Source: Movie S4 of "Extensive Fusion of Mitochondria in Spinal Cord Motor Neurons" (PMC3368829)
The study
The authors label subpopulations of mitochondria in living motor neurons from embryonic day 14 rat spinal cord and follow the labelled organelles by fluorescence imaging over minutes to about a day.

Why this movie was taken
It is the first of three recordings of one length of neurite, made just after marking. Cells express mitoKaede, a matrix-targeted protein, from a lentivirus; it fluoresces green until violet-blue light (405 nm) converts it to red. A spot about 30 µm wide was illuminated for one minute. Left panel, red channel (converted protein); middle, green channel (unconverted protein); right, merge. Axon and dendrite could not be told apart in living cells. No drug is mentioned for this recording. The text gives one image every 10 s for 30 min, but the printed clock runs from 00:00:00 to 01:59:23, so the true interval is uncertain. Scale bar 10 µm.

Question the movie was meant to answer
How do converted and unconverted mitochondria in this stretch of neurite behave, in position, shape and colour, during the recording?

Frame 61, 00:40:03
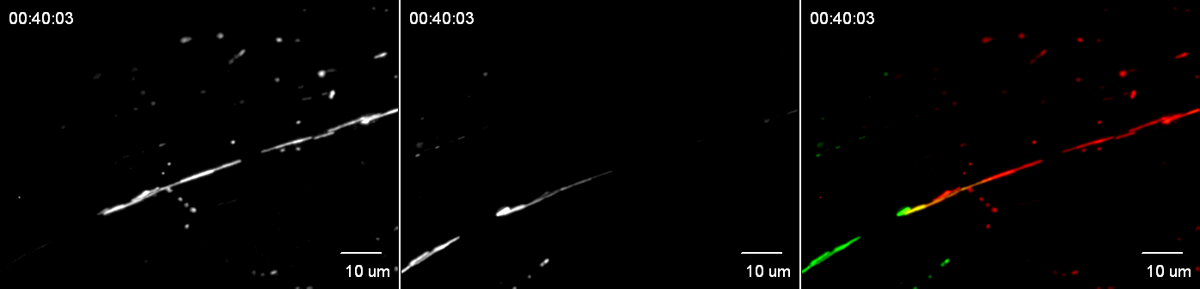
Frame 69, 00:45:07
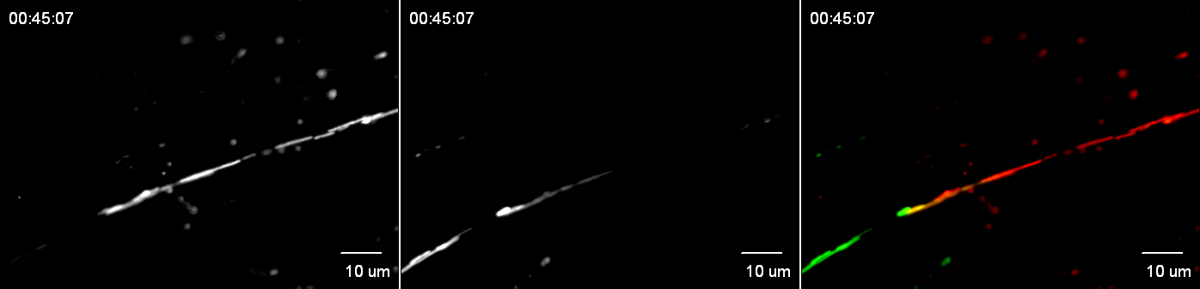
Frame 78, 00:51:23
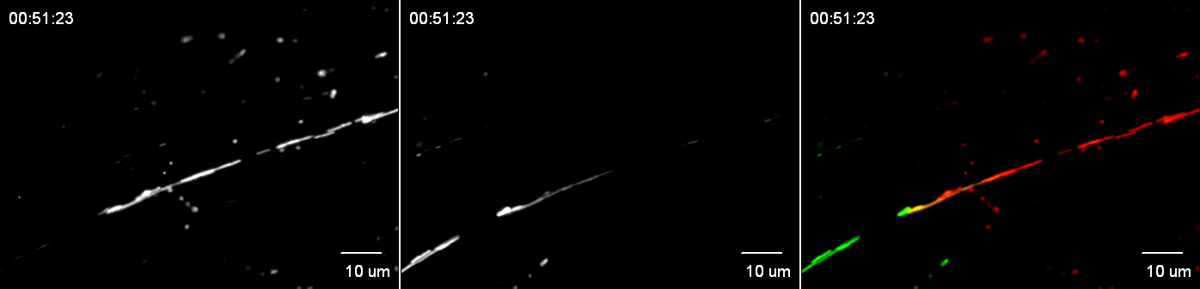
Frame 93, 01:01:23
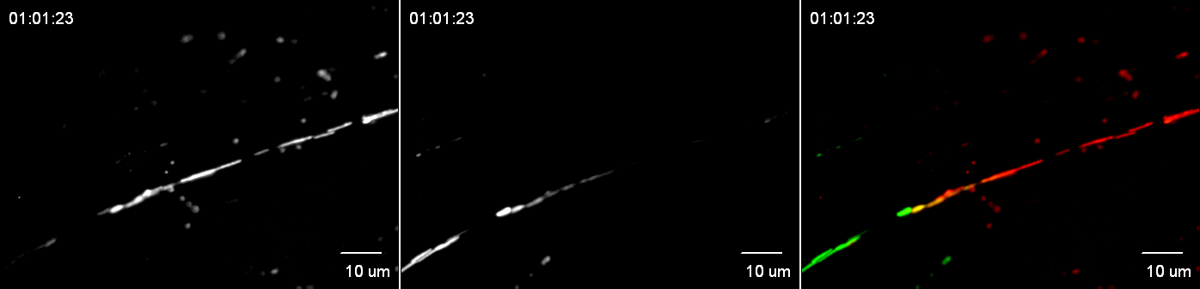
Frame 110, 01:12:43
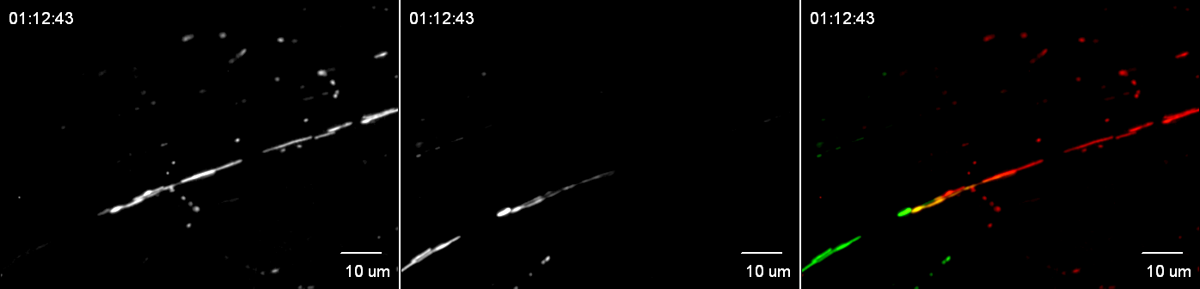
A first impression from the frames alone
A traveller carrying both mitoKaede forms reaches the boundary tail, and a purely converted mitochondrion leaves from the tip. A mitochondrion with both forms runs into the tail by frame 86. A small converted mitochondrion then appears beyond the tip about where an unbroken run would place it. It has no detectable unconverted protein, the tail keeps a new patch of both forms, and the tip loses converted signal. This is the best candidate here for exchange between unlike-marked mitochondria. Transient fusion followed by fission is known in other cells, but would normally leave both partners mixed. A purely converted departing organelle therefore fits better with the traveller docking while a stacked converted neighbour left. Such a queue-like replacement would itself be worth describing. Confidence in fusion is low.

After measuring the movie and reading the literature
Moving mitochondrion slides past a stationary one
A small moving mitochondrion that seemed to dock at one end of a row of mitochondria while another left from the other end can be followed through in one colour, so it is probably one organelle passing by, although its faint green signal is not clearly seen afterwards.

What could not be tested comes first: the file is clipped at the dark end and saturated at the bright end, so the green content of this organelle cannot be measured before and after, and everything rests on one event.

The first reader saw a mitochondrion with both mitoKaede forms run into the tail of a stationary body and a purely converted one leave from the other end, and suspected docking with replacement, or fusion. The start and end are real. The missing middle is mostly there, in red.

The mover reaches the tail by frame 83. A transient red excess then crosses the body at 200, 175, about 153, 131 and 119 px in frames 85 to 89 and emerges at 104 px in frame 90. My first test of this track used positions picked from those frames, so I repeated it with a line fixed only by where the organelle was seen outside the body. The red excess was matched by 0 of 141 sham starts, and in the middle frames 87-88 by 1 of 141. In frame 89 the organelle lies as a second prong beside the resident tip. The first reader's refuter, one uninterrupted passing organelle, is largely met.

Several measurements go the other way. Green is not traceable at frames 87-88 (58 of 141 shams as large). It was 24-45 grey levels going in over dark background and exactly zero in both clean gap frames, 91 and 92; clipping explains part, but I would still expect 10-20 levels. The tip loses red as the organelle leaves, and a patch at 150-160 px brightens at frame 87 and stays, with a red step that is unusual for this movie. Simultaneous red loss next to the patch suggests resident material shifting, which is inference. Later the leaver's footprint was greener by about 10 levels, but 7-14% of shams were too. So neither 'no unconverted protein' nor its presence is established.

Passing runs occur in 3 of 3 other movies opened; none can test the colour loss. The paper states that red and green movers traverse the field, and its Fig. 4 plots this leaver as isolated marks beyond the boundary. Passage, and transient fusion between moving and stationary axonal mitochondria, are described in PMC4705540.

Verdict: most likely ordinary passage (about 80%). Relay or brief exchange remains possible; contact, fusion and mechanism are untested.

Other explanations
(1) Relay: traveller docks near s=155 at frame 87 and a converted neighbour leaves the tip at frames 88-89 (about 9%). For: lasting patch from frame 87, tip loses red, no green on the leaver in 2 of 2 gap frames, green track lost at frames 87-88. Against: needs replacement within about one frame at the place and speed of a single run; red excess in the middle frames matched by 1 of 141 shams; simultaneous loss at s=160-170; no visible rise in whole-body green, though noise makes that weak.
(2) Passing with brief fusion or partial transfer that leaves green behind (about 7%). For: displayed green falls from 24-69 to 0 while red is similar. Against: contact with a green-rich tip should add green, not remove it; no pause; suggestive green later. In S3, the event the authors call fusion, green spreads along the target and persists.
(3) Docking plus unrelated fission at the tip (about 3%): would not put red on the same line.
(4) Pure artefact (about 1%): seen over many frames and in both the red and merged panels. Focus jumps at frames 85 and 93 disturb totals, and the track survives focus correction.

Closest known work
PMC3368829 (source, opened): motile mitochondria traverse rows of stationary ones, and one fast one fuses in S3. Same system; this event is plotted, not described.
PMC4705540 (opened, passages; nearest other paper): in Drosophila axons stationary and moving mitochondria undergo fusion, fission and 'combined fusion and fission' likened to kiss-and-run; bleached stationary mitochondria recovered abruptly, always with a passing mover; its model also lets movers 'simply pass by'. Differs: one colour plus bleaching.
PMC3359327 (opened, passages): fusion followed by fission in HeLa and MEF cells, not neurons.
PMC8216566 (abstract opening only, not opened): model in which moving and stationary pools exchange by transient fusion/fission or by halting and restarting.
Left as new: nothing established; only the untested possibility that one colour was lost, or one organelle replaced, during this single passage.

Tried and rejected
First line test partly circular; replaced by a check. Green of the leaver over the unconverted group: suggestive, within shams; frames 93-94 confounded by an unconverted organelle setting out the other way. Content conservation: noise and saturation too large. Red-to-green crosstalk test on bright red spots failed because its mask included the printed clock; bleed-through is therefore untested by me. First S5/S6 kymographs used the S4 path and missed the neurite; redone. Automatic green peak in S3 locked onto the panel's left edge, so S3 is used by eye only. Merged panel as a less clipped green source: same scale.

